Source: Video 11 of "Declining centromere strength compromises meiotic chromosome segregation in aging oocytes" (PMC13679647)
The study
The authors examine spindles and centromeres in oocytes from young and older female mice. They also use TRIM-Away (injected antibody plus TRIM21, which degrades the antibody's target) to remove the centromere protein CENP-A, and test the roles of CENP-C and CENP-B in meiosis.

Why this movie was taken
It is a control in an experiment on oocytes from CENP-B knockout mice. A prophase-arrested oocyte was injected with TRIM21 mRNA, control IgG instead of CENP-A antibody, and mRNA for mNeonGreen alone instead of mNeonGreen-CENP-C, then released from arrest. Chromosomes carry H2B-mScarlet (magenta, the only channel labelled). Single panel; live confocal imaging at 37°C, z-stacks covering 70 µm every 6 min. Filming starts around germinal vesicle breakdown; the printed clock runs from 0.0 to 13.8 h. Scale bar 10 µm. Whether each frame is a projection is not stated for this movie.

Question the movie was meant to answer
How do chromosomes move, align and segregate during meiosis in an oocyte lacking CENP-B, when CENP-A is not targeted and no extra CENP-C is supplied?

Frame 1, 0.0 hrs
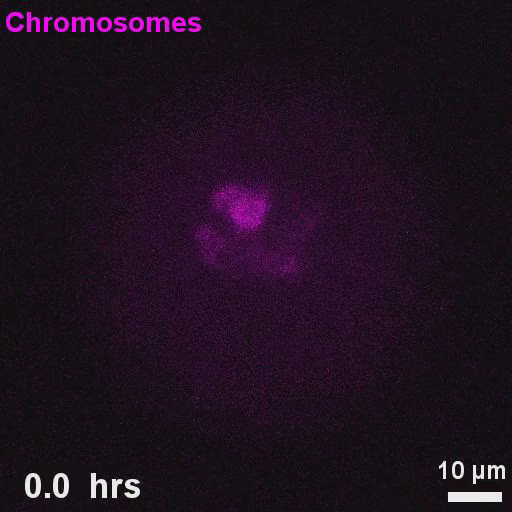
This mouse oocyte is at the threshold of meiosis I, its chromatin still spread over a nucleus-sized region near the cell's centre. H2B-mScarlet marks one dense mass and fainter patches arranged around a darker interior, spanning about 20 µm, roughly the width of a germinal vesicle. The bright mass is probably chromatin gathered beside the nucleolus. Individual bivalents cannot be resolved, so condensation is probably incomplete. With no envelope marker, I can't tell whether breakdown has occurred. Unincorporated H2B faintly fills the cytoplasm, outlining a cell some 65 µm across.

In mouse oocytes, release from arrest activates CDK1, the envelope breaks down and 20 bivalents condense. A spindle then assembles without centrosomes, from many microtubule-organizing centres. Kinetochores built on CENP-A chromatin, largely through CENP-C, attach the bivalents to microtubules. After hours of alignment and spindle migration to the cortex, separase cleaves arm cohesin, and one set of homologues leaves in a small polar body.

CENP-B binds centromeric satellite DNA and helps retain CENP-C, offering a route partly parallel to CENP-A. This oocyte lacks CENP-B but keeps CENP-A, since control IgG gives TRIM21 no centromere target. The movie therefore tests whether the remaining pathway supports alignment and segregation by itself.

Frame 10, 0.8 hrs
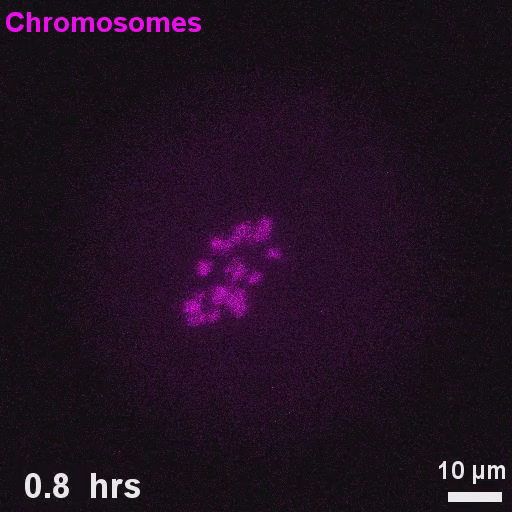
The oocyte has condensed its chromatin into separate chromosome bodies and has probably entered prometaphase I. The large mass and diffuse patches break into lumps by about 0.3 h, sharpen into rods by 0.5–0.7 h, and are now roughly a dozen compact bodies and clusters. Condensin probably drives this under CDK1. Fewer than 20 bivalents can be counted, probably because some overlap or lie out of focus.

The chromosomes also rearrange quickly: an outlying body seen at 0.5 h is close to the rest by 0.7 h, and the group now forms a loose, elongated cluster about 25 µm long. Such mixing suggests the envelope has broken down and microtubules are moving the chromosomes, although neither is labelled. In mouse oocytes, early movements rely largely on lateral contacts and chromokinesins, with stable end-on kinetochore attachments coming hours later. Condensation and early gathering therefore proceed without CENP-B, but centromere strength is not yet really tested.

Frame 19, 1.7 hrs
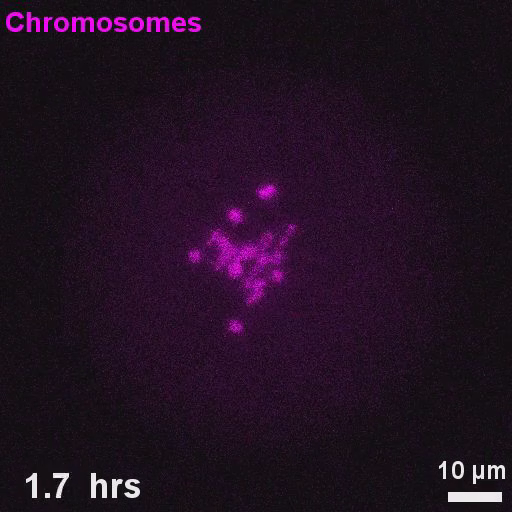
The oocyte is in prometaphase I, and its chromosomes first disperse and then begin to gather centrally. The group stretches from about 25 to 36 µm by 1.1 h, separating into some 15 compact bodies, then shortens to about 23 µm by 1.5 h. At 1.4–1.5 h the chromosomes form loops around chromosome-free spaces, and within the next 12 minutes or so most collect into a central cluster about 15 µm across. At least four bodies remain outside it.

In other mouse oocytes, a growing microtubule ball pushes chromosomes to its surface, where they form a belt before the spindle becomes clearly bipolar. The dispersal, hollow arrangement and gathering probably reflect that sequence, though a turning chromosome group could also change which parts overlap. The outliers may still lack the contacts needed to move inward. Stragglers are common this early, so they do not show a CENP-B defect, and no metaphase plate has formed.

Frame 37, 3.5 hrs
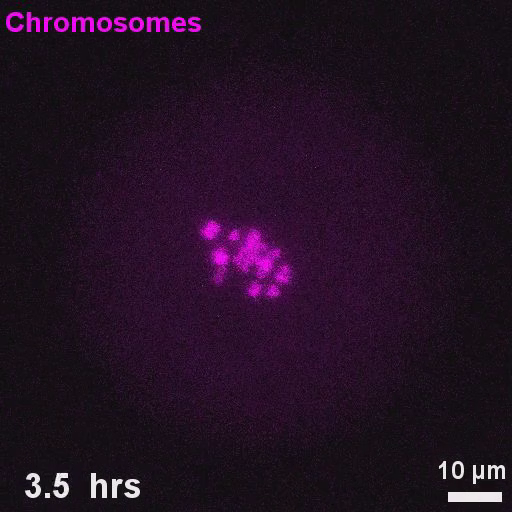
The oocyte is still in prometaphase I, drawing its outlying chromosomes into one band that then partly loosens again. Several bivalents already appear as parallel slanted rods at 2.0–2.1 h, as if stretched along a common axis. At 2.6 h the chromosomes still form two groups about 2 µm apart, with one straggler beside them. Six minutes later both gaps close, leaving a band about 20 µm long and 10 µm wide. The gathering is not yet stable: a narrow gap reopens by 2.9 h, and by 3.4 h several bodies, including a pair at one end, stand off by 1–3 µm as the band tilts.

In other mouse oocytes, the microtubule ball elongates into a bipolar spindle around this stage, and chromosomes collect in an equatorial belt. This band may be such a belt seen edge-on, and its tilt may reflect spindle rotation. Slanted rods across it at 2.9 h may be bivalents orienting toward opposite poles, but without microtubule or kinetochore markers, neither spindle shape nor biorientation can be confirmed.

Congression therefore progresses without CENP-B, though a tight plate is absent, as is normal this early. The chromosomes remain near the cell's centre, so the spindle has probably not migrated.

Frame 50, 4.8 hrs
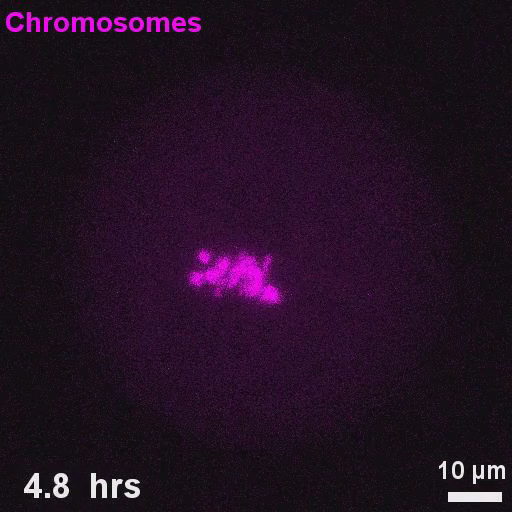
The oocyte remains in prometaphase I, and its bivalents keep moving in and out of the band rather than settling into a plate. One chromosome body stands clear of the band's end at 4.0 h, and at 4.1 h another stands off the opposite side, each across a gap of about 2 µm, while others reach out on the other flank, so the group spans nearly 20 µm in both directions. By 4.3–4.4 h no separate outlier is visible, and the band is about 18 µm long and 10 µm wide, much as it is at 4.8 h.

Excursion followed by recovery suggests that attachments are still being made and released. In other mouse oocytes, Aurora B/C kinases destabilise incorrect attachments over several hours. Rods projecting from both sides of the band at 4.6 h are probably bivalents stretched along the spindle axis, though tension isn't measured.

Chromosomes without CENP-B can therefore regain the band. The group now sits about 5–6 µm off-centre, possibly early spindle drift, but still far from the cortex.

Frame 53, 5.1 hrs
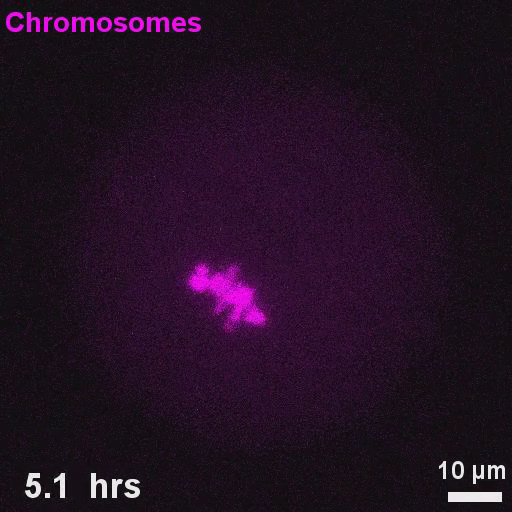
The oocyte is still in prometaphase I, and its chromosomes are turning as a unit while the band tightens. The band's axis swings by about 20° in 18 minutes while the chromosomes keep much of their order along it, so the spindle holding them has probably rotated; a tilt in depth could contribute. One body that sat apart at the band's end touches its neighbours by 5.0 h and has merged with them by 5.1 h.

Rods now project from both flanks, roughly perpendicular to the band. This strengthens the reading that some bivalents are stretched toward opposite poles, although others may simply not yet be centred. The band is still ragged, so alignment without CENP-B is progressing but incomplete.

The group has also shifted about 4 µm and now lies roughly 9 µm off-centre. In other mouse oocytes, actin drives spindle migration, but this move is too short and recent to tell from drift, and the cortex is still distant.

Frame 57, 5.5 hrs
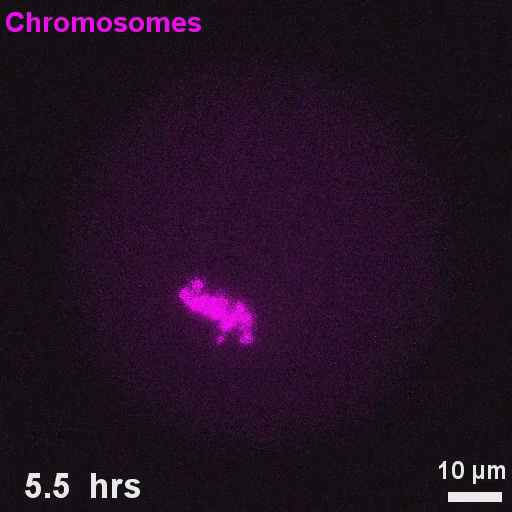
The oocyte remains in prometaphase I. Its chromosomes are travelling outward together while individual bivalents are still being positioned. The group moves steadily, about 3 µm in 24 minutes, and now lies some 12–13 µm off-centre, still roughly 20 µm from the nearer cell edge. Because this continues the earlier shift while the cell outline barely moves, directed spindle migration is now more likely than random drift. Actin is the probable driver, as in other mouse oocytes, though neither actin nor the spindle is visible.

The band's axis changes little, so its turning has slowed. One chromosome body separates by a narrow gap from the band's end at 5.3 h and reconnects by 5.4 h. Rods along the centre-facing flank become less prominent after 5.2 h, but bodies still protrude at both ends at 5.5 h. Attachment correction probably continues. Without CENP-B, chromosomes can still be gathered and carried along together, but they have not formed a compact plate.

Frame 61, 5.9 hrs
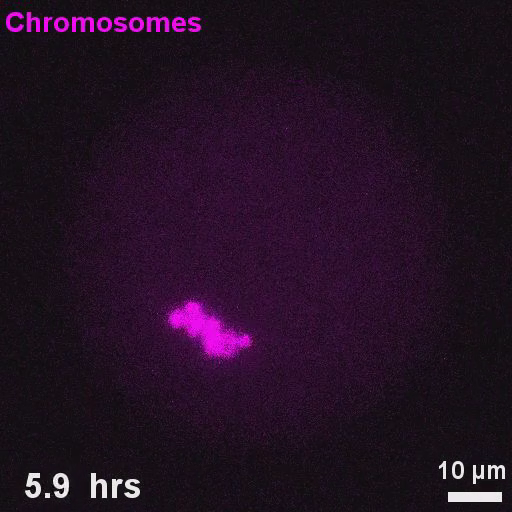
The oocyte is still in prometaphase I, and it keeps carrying its chromosomes toward the cortex while drawing the band together. The group advances about 4 µm in 24 minutes at a nearly steady pace, and now lies some 16–17 µm off-centre, roughly halfway to the cell edge. Continued outward movement while the cell outline barely shifts strengthens the case for spindle migration.

Two bodies that protruded at the band's ends at 5.5 h rejoin the mass by 5.6 h, and after a looser, ragged stage at 5.7 h the chromosomes form their most compact band so far, about 15 µm long, at 5.8 h. Progressive attachment correction probably contributes, though a change in viewing angle could hide projections. By 5.9 h the band narrows in the middle and one body extends from its end. The two lobes remain joined along the band's length, so this looks like uneven alignment rather than anaphase. Without CENP-B, congression is improving but still fluctuates.

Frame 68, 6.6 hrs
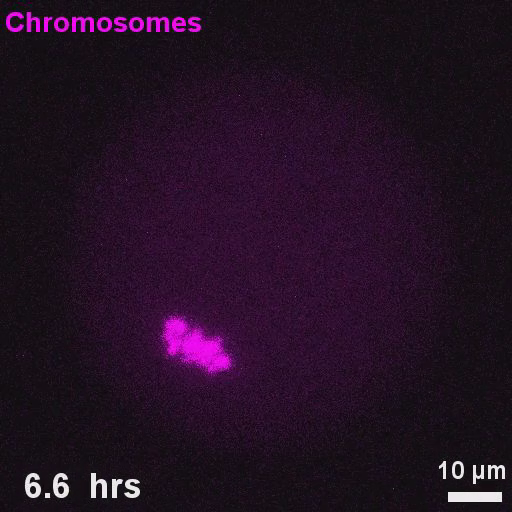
The oocyte is still in prometaphase I, migrating its chromosomes outward while individual bivalents break away from the band and return. The body extending from the band's end at 5.9 h rejoins by 6.0 h. The clearest excursion comes at 6.2 h, when one chromosome body stands off the centre-facing side at the band's opposite end, with a slight gap; it is back against the band six minutes later. At 6.3 h another projects from the cortex-facing flank, at 6.4 h one projects from the centre-facing flank, and neither stands out by 6.5 h. Some attachments are probably still being corrected, and the band remains about 15 µm long and notched at 6.6 h.

The group gains about 4 µm in 42 minutes, roughly half its earlier speed, and lies some 20 µm off-centre, about 15 µm from the cell edge. It travels broadside, so if the band is the equator, the spindle is probably moving pole-first. In other mouse oocytes, that geometry sets up polar body extrusion. Without CENP-B, the chromosomes stay together during migration, but stable alignment is not yet achieved.

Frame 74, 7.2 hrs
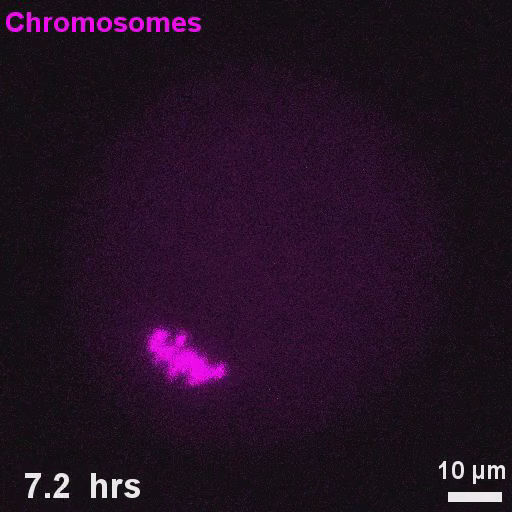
The oocyte is still in prometaphase I, carrying its chromosomes toward the cortex at an unchanged pace while the band stays unsettled. The group moves another 3 µm or so in 36 minutes and now lies about 23 µm off-centre, some 12 µm from the cell edge, still travelling broadside. This sustained course further supports directed spindle migration.

The band loosens slightly, to about 16 µm, with bodies splayed at both ends by 6.9 h. A faint rod extends about 3 µm from the cortex-facing flank at 7.1 h and is gone six minutes later, when a different spot on the centre-facing flank protrudes. These are probably bivalents being pulled briefly toward one pole and recovering, although turning of the group could expose or hide them. No two sets separate, so homologues have not begun anaphase. Without CENP-B, the bivalents remain gathered but a tight plate has not formed; in other mouse oocytes, anaphase I is often still an hour or more away.

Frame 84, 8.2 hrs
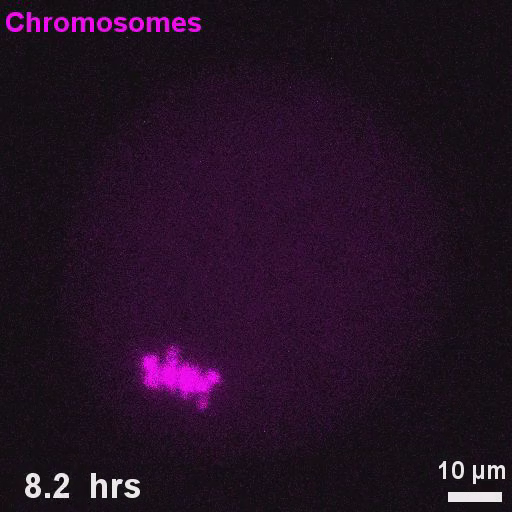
The oocyte is in late prometaphase I, with its bivalents lining up more regularly as the band turns. A notch near one end at 7.4 h fills by 7.5 h, and by 8.0 h thick rods lie side by side across the band, as expected if most bivalents are stretched toward opposite poles.

One chromosome is slower to settle: from 7.5 h a projection near the band's other end comes and goes on the cortex-facing flank. It is plainest at 7.8–7.9 h, shorter at 8.0 h, and long again at 8.1–8.2 h as a faint, narrow-necked stub. Because it keeps returning at one place over some 40 minutes, unlike the earlier brief excursions, it may be a bivalent held nearer one pole or one repeatedly stretched. A second projection, hinted at 7.8 h, stands out on the opposite flank from 8.1 h, but the mass stays whole, so this is not anaphase.

The band rotates by about 20°, probably with its spindle, and travels slightly obliquely. Migration slows to about 3 µm in the hour, leaving the chromosomes roughly 10 µm from the cell edge. Most align without CENP-B, but not yet all.

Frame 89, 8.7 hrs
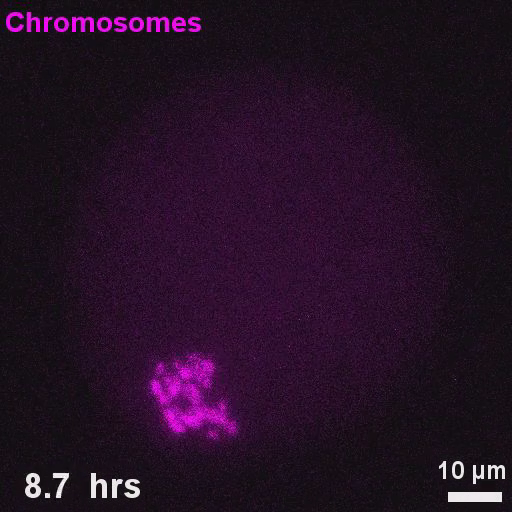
The oocyte has most likely entered anaphase I, pulling homologues apart minutes after its bivalents reach their best alignment. The two projections settle at different times: the cortex-facing stub is mostly drawn in by 8.4 h, with a small tip still visible at 8.5 h, whereas the centre-facing projection is longest at 8.4 h and is largely drawn in only by 8.6 h. That leaves a metaphase-like plate of side-by-side rods about 14 µm long and 7–8 µm thick. Six minutes later the chromosomes span about 16 µm across the former plate, with one cluster toward the cortex, another toward the cell's centre, and bodies still strung between them.

In other oocytes, APC/C activity triggers securin and cyclin B loss, freeing separase to cut arm cohesin; an abrupt change after hours of fluctuation fits that switch. A plate turning face-on could also look open, but it would need a much faster turn than any seen so far.

The intermediate bodies may be homologues still separating, too early to call lagging. Before opening, the plate had advanced to roughly 7 µm from the cell edge, which positions the outer set for a polar body. Alignment and onset of segregation therefore seem possible without CENP-B.

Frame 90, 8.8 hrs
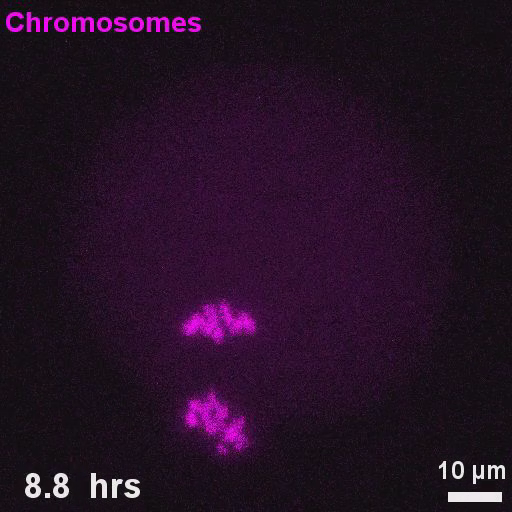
The oocyte is completing homologue separation in anaphase I: within about six minutes, the chromosomes part into two sets whose centres lie roughly 18 µm apart. This confirms the anaphase reading and rules out a plate turning face-on. The bodies strung between the sets at 8.7 h have joined one side or the other, so they were probably homologues in transit rather than laggards, and no chromatin bridge or straggler is visible.

The inner set travels about 11 µm back toward the cell's centre and some 7 µm sideways, whereas the outer set shifts only 3–4 µm, nearly all of it sideways, so it has not yet advanced outward. The line joining the sets turns at the same time, so the spindle is probably swinging as well as elongating. Elongation against an outer pole held near the cortex would produce this asymmetry, although the spindle is unlabelled. The inner set forms an arc bowed poleward; the outer set is looser and reaches about the former cell edge, where a polar body could form, but no cleavage is evident.

The two sets carry similar total H2B signal, which fits a roughly equal split, but equal chromosome numbers can't be verified. Bulk segregation therefore proceeds without CENP-B.

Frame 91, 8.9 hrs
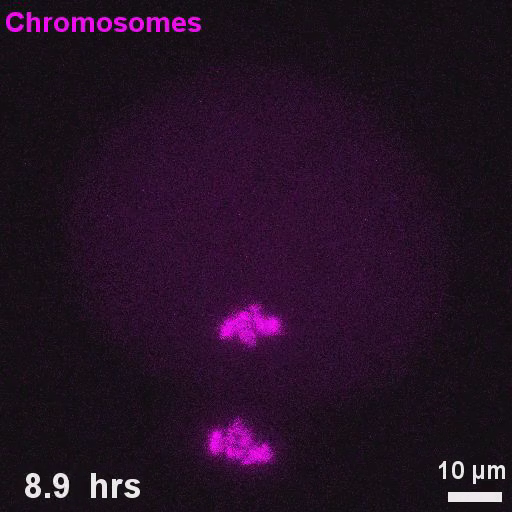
The oocyte is in late anaphase I, still moving its homologue sets apart, though more slowly, and probably beginning to form the first polar body. The centres of the sets move from about 18 to 22 µm apart in six minutes, a much smaller gain than in the preceding interval. Nearly all of it comes from the outer set, which advances about 4 µm outward, while the inner set holds its depth. The main motion has therefore switched from inward to outward. Spindle elongation probably continues, and an outward push on the spindle may be added: in other mouse oocytes, falling CDK1 activity after anaphase onset triggers formin-driven cytoplasmic actin that propels the spindle into the cortex and makes it protrude (PMC6168559). Actin isn't labelled here.

The outer set now lies several micrometres beyond the former cell edge, and faint cytoplasmic H2B extends toward it as the main outline draws in beside it. This suggests a cortical bulge, although no completed cleavage is visible. Both sets also shift sideways together by 4–6 µm, probably because the spindle or the whole oocyte is turning.

The sets become more compact, particularly the inner one, and no lagging chromosome or bridge appears. Without CENP-B, clean bulk separation continues.

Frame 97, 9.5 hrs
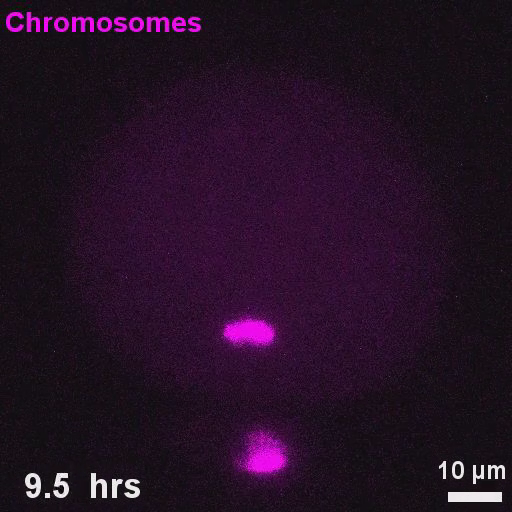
The oocyte is probably in telophase I: its homologue sets have stopped separating and are packing together, and the first polar body is probably being cut off. The sets reach about 23 µm apart by 9.0 h and stay there, so spindle elongation has ended. Inner chromosomes distinguishable at 8.9 h merge by 9.2 h into a smooth bar about 10 µm long and 5 µm thick. In other mouse oocytes, chromosomes stay condensed into meiosis II without rebuilding a nucleus, so this is probably clustering rather than decondensation.

A projection on the outer set's oocyte-facing side is drawn in by about 9.2 h. From 9.3 h this set shortens and reshapes into a bright mass with a dimmer oocyte-facing part, while the inner bar barely moves. Such independent movement suggests weaker mechanical coupling; turning or defocus could explain the dimmer part. The outer set lies about 10 µm beyond the main cytoplasmic outline, favouring polar body formation, though abscission can't be seen. No laggard or bridge appears, so visible segregation remains clean without CENP-B.

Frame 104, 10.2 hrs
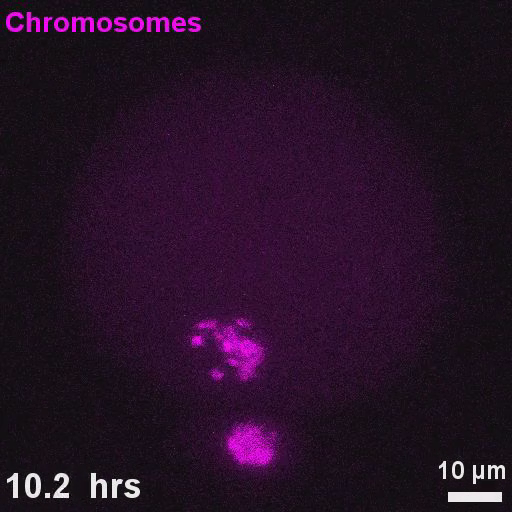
The oocyte has most likely entered meiosis II and is in early prometaphase II, breaking up the chromosome cluster it formed after anaphase. The retained bar stays compact until about 9.7 h and bends by 9.9 h. Between 10.0 and 10.2 h it fragments into a denser group and several detached bodies, spread over about 14 by 12 µm. Renewed CDK1 activity and a new spindle assembling around the chromosomes probably drive this. Discrete bodies reappearing within minutes supports the earlier view that chromosomes clustered without decondensing. They should be dyads, but dyads can't be told from single chromatids here, so scattering alone doesn't show cohesion loss.

The outer set instead rounds into one mass about 9 µm across, as expected for a polar body cut off from the oocyte's cytoplasm. The sets' centres close from 23 to about 18 µm, suggesting the meiosis I spindle no longer props them apart. Without CENP-B, the oocyte can begin a second round of chromosome capture; alignment is still untested.

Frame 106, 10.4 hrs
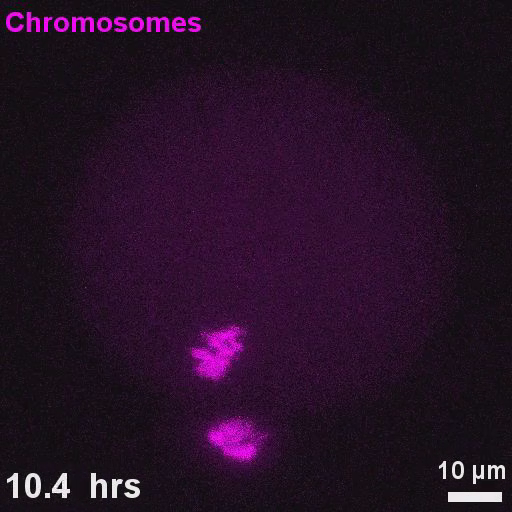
The oocyte is rapidly gathering its meiosis II chromosomes, probably as they are captured by a new spindle. Most of the detached bodies have joined a lacy cluster by 10.3 h, with one still separated by a narrow gap of about 1 µm. By 10.4 h that one no longer stands apart, and the chromosomes form a slanted, uneven band about 11 µm long and 6 µm wide, with short rods projecting from its flank. Part of this narrowing could come from the group turning edge-on, but the loss of outliers favours real gathering. It takes about 12 minutes, against hours in meiosis I, probably because a smaller chromosome set is gathered over a shorter distance. Biorientation can't be judged yet.

The outer set, rounded at 10.2 h, now shows two lobes divided by a narrow gap. Its chromosomes are probably still condensed and rearranging within the polar body, though turning could also expose the gap. Both sets shift sideways together by about 3 µm, suggesting the whole oocyte is turning. Early congression in meiosis II therefore proceeds without CENP-B.

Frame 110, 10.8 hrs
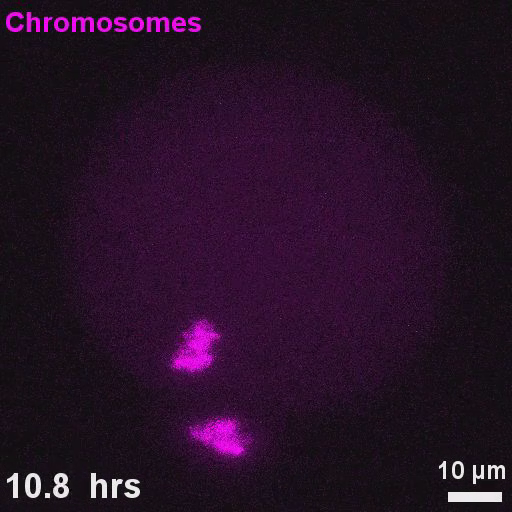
The oocyte is still in prometaphase II, tightening its chromosomes into a band but not yet holding them there. The flank rods shorten by 10.5 h and are gone by 10.7 h, when the band is narrow and smooth, about 12 µm long and 4–5 µm wide. Six minutes later its cortex-nearer end splays to about 7 µm and a body projects near the other end. Dyads are probably still making and correcting attachments, though turning of the group could also widen it.

The band's long axis points roughly toward the cortex. If it is the equator, the spindle lies nearly parallel to the cell surface, as is typical of mouse meiosis II, whereas in meiosis I the chromosomes travelled broadside toward it.

In the polar body, the gap between the two lobes closes by 10.6 h. Both sets shift sideways until 10.7 h, but the polar body chromosomes move only about 2.5 µm while the oocyte's move about 4 µm, the last 2 µm of it alone. Some whole-oocyte turning probably continues, but the meiosis II spindle now seems to be moving on its own as well. Without CENP-B, a plate-like arrangement is reached quickly, but its stability is unproven.

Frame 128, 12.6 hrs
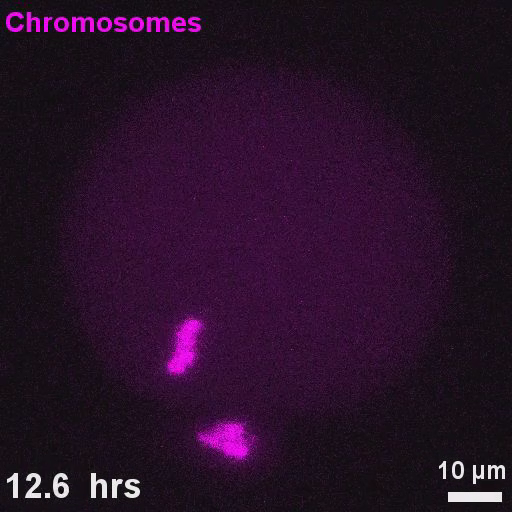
The oocyte has probably reached metaphase II and is holding its chromosomes at the equator. The splayed end and projecting body seen at 10.8 h are gone by about 11.1–11.2 h, leaving a plate-like band that lasts until at least 12.6 h, when it is about 11–12 µm long and 4 µm wide. The band still becomes notched and uneven at 11.4 and 12.0 h and rocks by about 15–20°, so some attachments may still be adjusting, or the spindle may be turning, but no lasting outlier appears.

The whole band also moves: it travels nearly 4 µm sideways along the cortex, away from the polar body, by 11.4 h and then comes about halfway back, while the polar body chromosomes stay in place with one wedge-shaped outline. The spindle has therefore probably moved within the oocyte, rather than the whole oocyte turning.

No sister separation is visible. In other mouse oocytes, Emi2 restrains APC/C and holds metaphase II until fertilisation; this pause fits that arrest but is still short. The band continues to point roughly toward the cortex, supporting a spindle nearly parallel to the surface. Without CENP-B, alignment in meiosis II is thus sustained as well as reached. Alignment does not prove correct attachment: in other mouse eggs, over a fifth of metaphase II attachments are merotelic or lateral (PMC6680117).

